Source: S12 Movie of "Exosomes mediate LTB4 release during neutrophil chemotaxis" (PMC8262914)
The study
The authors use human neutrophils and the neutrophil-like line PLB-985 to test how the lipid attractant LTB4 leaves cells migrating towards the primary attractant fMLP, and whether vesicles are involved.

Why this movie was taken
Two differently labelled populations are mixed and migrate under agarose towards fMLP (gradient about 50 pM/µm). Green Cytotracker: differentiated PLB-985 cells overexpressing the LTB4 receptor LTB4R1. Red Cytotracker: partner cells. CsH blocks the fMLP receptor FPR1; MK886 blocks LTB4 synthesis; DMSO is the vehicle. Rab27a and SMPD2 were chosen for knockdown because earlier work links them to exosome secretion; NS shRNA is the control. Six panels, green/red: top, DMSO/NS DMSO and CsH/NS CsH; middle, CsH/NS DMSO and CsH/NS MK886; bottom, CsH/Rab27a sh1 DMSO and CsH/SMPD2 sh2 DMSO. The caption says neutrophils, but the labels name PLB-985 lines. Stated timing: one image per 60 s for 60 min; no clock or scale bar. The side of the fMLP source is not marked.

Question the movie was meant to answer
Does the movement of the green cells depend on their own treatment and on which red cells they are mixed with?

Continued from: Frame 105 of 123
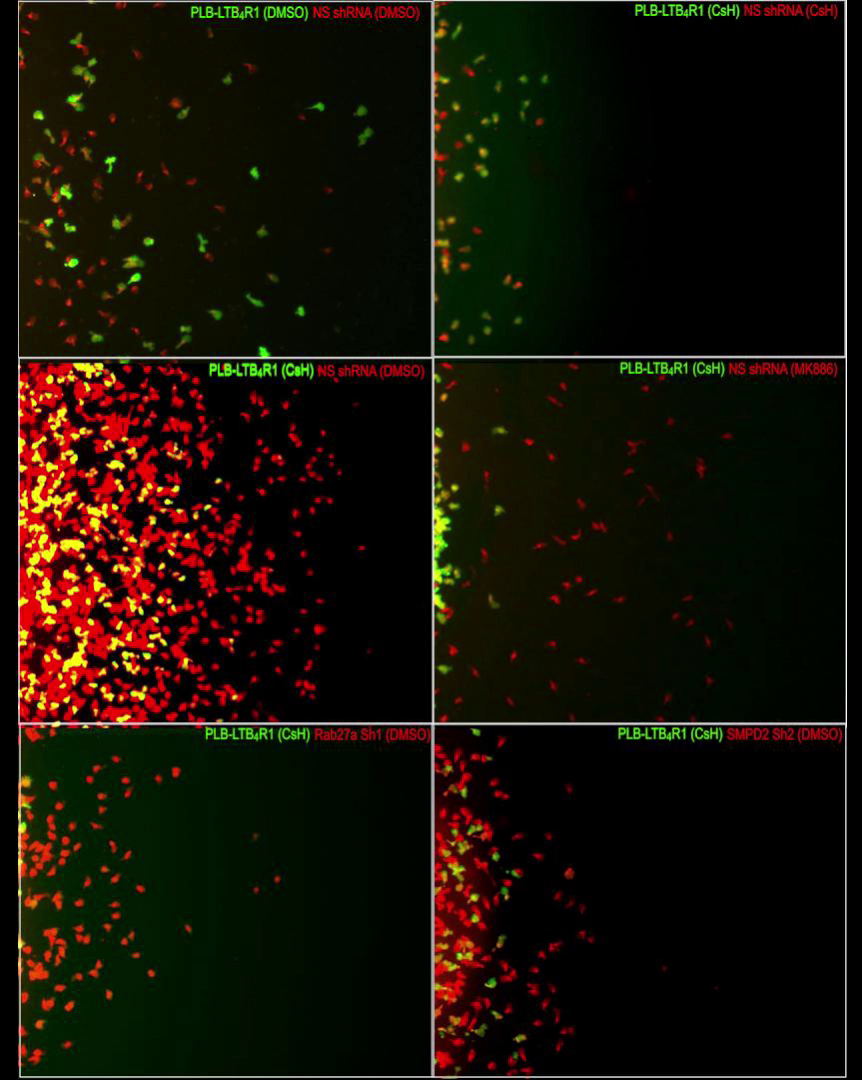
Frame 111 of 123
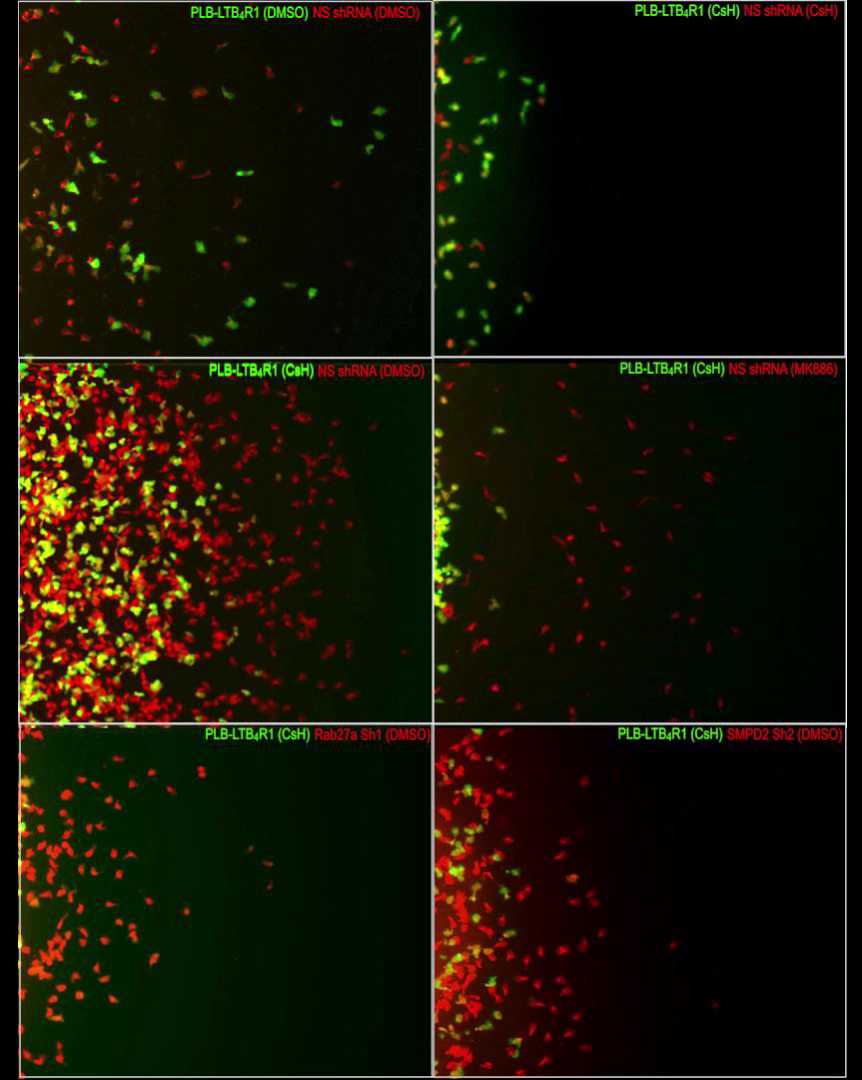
The relay-competent mixture stays the only one in which CsH-treated LTB4R1 cells advance in large numbers. Their leading edge again lies somewhat farther out, and as the signals rescale, fainter LTB4R1 cells become visible beyond the dense band, among forward partners whose signal probably masked them. How much of this small gain is movement and how much is unmasking is unclear. One leading partner steadily advances.

MK886-treated partners also gain ground, but the LTB4R1 cells outside their cluster are virtually fixed, so nearby moving neighbours alone do not mobilise them. The foremost Rab27a-knockdown trio shuffles without net gain while a follower advances clearly; LTB4R1 cells stay at the edge, still consistent with poor LTB4 export. SMPD2-knockdown partners edge outward, again without clear recruitment.

With both sides on CsH, forward cells barely move. The leading uninhibited LTB4R1 cells continue outward, while others turn sideways.

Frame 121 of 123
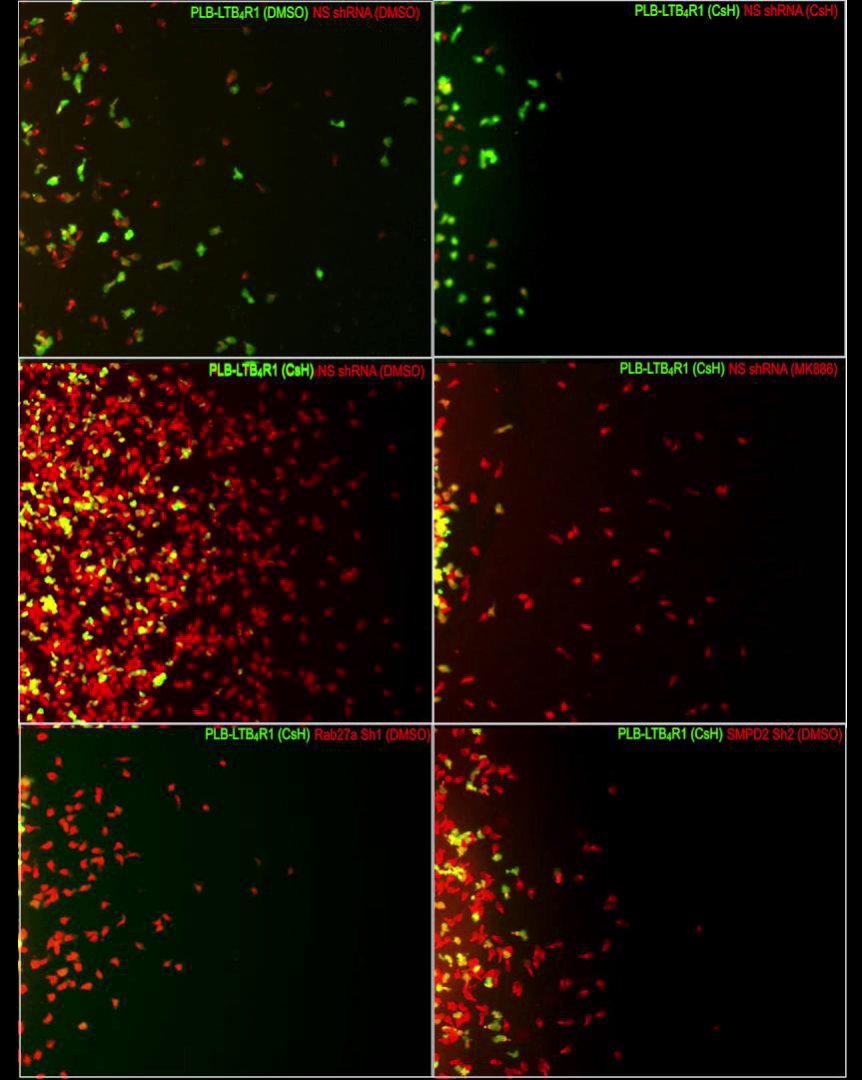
The system nears the end of the recording with its split intact: FPR1-competent partners still climb the presumed fMLP gradient, but CsH-treated LTB4R1 cells are spread far out only beside relay-competent partners. There, forward partners fan farther out while clearly labelled LTB4R1 cells remain through the dense band. Their leading edge shows no further gain here, although fainter cells ahead of it are hard to see after signal rescaling.

MK886-treated leaders gain ground past nearly stationary LTB4R1 cells. One of the Rab27a-knockdown trio advances, another slips back and followers spread outward, with the few visible LTB4R1 cells still at the edge. One SMPD2-knockdown leader moves out and another sideways; LTB4R1 cells stay among crowded partners and end short of the double-CsH baseline, where one cell edges forward. Crowding alone therefore seems insufficient.

Uninhibited LTB4R1 leaders mostly advance, though one stalls. Together this supports recruitment by partner-made LTB4, perhaps released through an exosome-linked route, but unequal cell numbers, the few LTB4R1 cells in the Rab27a mixture and the absence of LTB4 or vesicle imaging leave that inferred.

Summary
Neutrophil-like PLB-985 cells crawl under agarose as FPR1 senses fMLP. Known work shows that fMLP also induces LTB4, released in vesicles, which attracts neighbours [PMC4711796]. Here CsH-treated LTB4R1 cells serve as reporters of that relay. The file holds only 38 distinct images, each shown about three times; at the stated 60 s interval they cover 37 min, whereas a 60 min span would mean about 97 s between images. Times below use 60 s.

At the start, uninhibited cells were already out and double-CsH cells almost absent. By about 15 min (frame 50), about 150 or more competent partners had entered, with CsH-treated LTB4R1 cells massed behind their leaders. By about 32–37 min (frames 105–121), both populations had spread; the LTB4R1 leading edge had moved outward largely with the partner pack but trailed it. MK886-treated, Rab27a-knockdown and SMPD2-knockdown partners also advanced, with brief stalls, but LTB4R1 cells stayed clustered at the edge in the first two mixtures and near it in the third. Uninhibited LTB4R1 cells advanced throughout. With both sides on CsH, a modest number of cells edged out and the leak built up, so the block is incomplete. This fits recruitment by partner-made LTB4, though neither LTB4 nor vesicles were imaged.

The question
Partly answered, with a yes on both counts. Own treatment: uninhibited LTB4R1 cells led their mixture, whereas with both sides on CsH few moved far (frames 1, 50, 121), although the partners' treatment changed too. Partner identity: CsH-treated LTB4R1 cells advanced in large numbers beside competent partners, but barely beside MK886-treated or Rab27a-knockdown partners that were themselves migrating (frames 50, 73, 105, 121). The Rab27a mixture shows only a short row of LTB4R1 cells at the edge, and those that can be followed never shift, so unresponsive or poorly loaded cells are not excluded. The SMPD2 mixture is weaker evidence: its LTB4R1 cells began ahead of the double-CsH baseline and ended short of it, and in a companion movie of the knockdown lines alone (1 µM fMLP) SMPD2 sh2 cells themselves appeared to lag controls. Far more partners entered the competent mixture, signal scaling fluctuates, and each condition is one movie with one hairpin, so density and loading remain confounders.

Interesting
1. CsH-treated LTB4R1 cells beside MK886-treated (most of them), Rab27a-knockdown and SMPD2-knockdown partners all ended closer to the edge than those in the double-CsH mixture. Migrating partners might deplete or mask residual cues, or loading may differ. Low confidence; test with matched numbers and LTB4R1 cells alone.

2. Uninhibited LTB4R1 cells tended to lead their control partners, from the first frame. Extra receptor may heighten sensitivity to relayed LTB4. Moderate confidence in the lead, low in the cause; test with an LTB4R1 antagonist, a vector control and a dye swap.

3. The same control partners entered by the hundreds in one mixture but by dozens with uninhibited LTB4R1 cells, and CsH-treated LTB4R1 cells moved outward with the dense band while rarely joining its leaders. Entry might feed on itself, with the relay strongest where partners crowd, but uneven loading is as likely. Low confidence; titrate partner number, image an LTB4 sensor and track individual cells at fixed signal scaling.

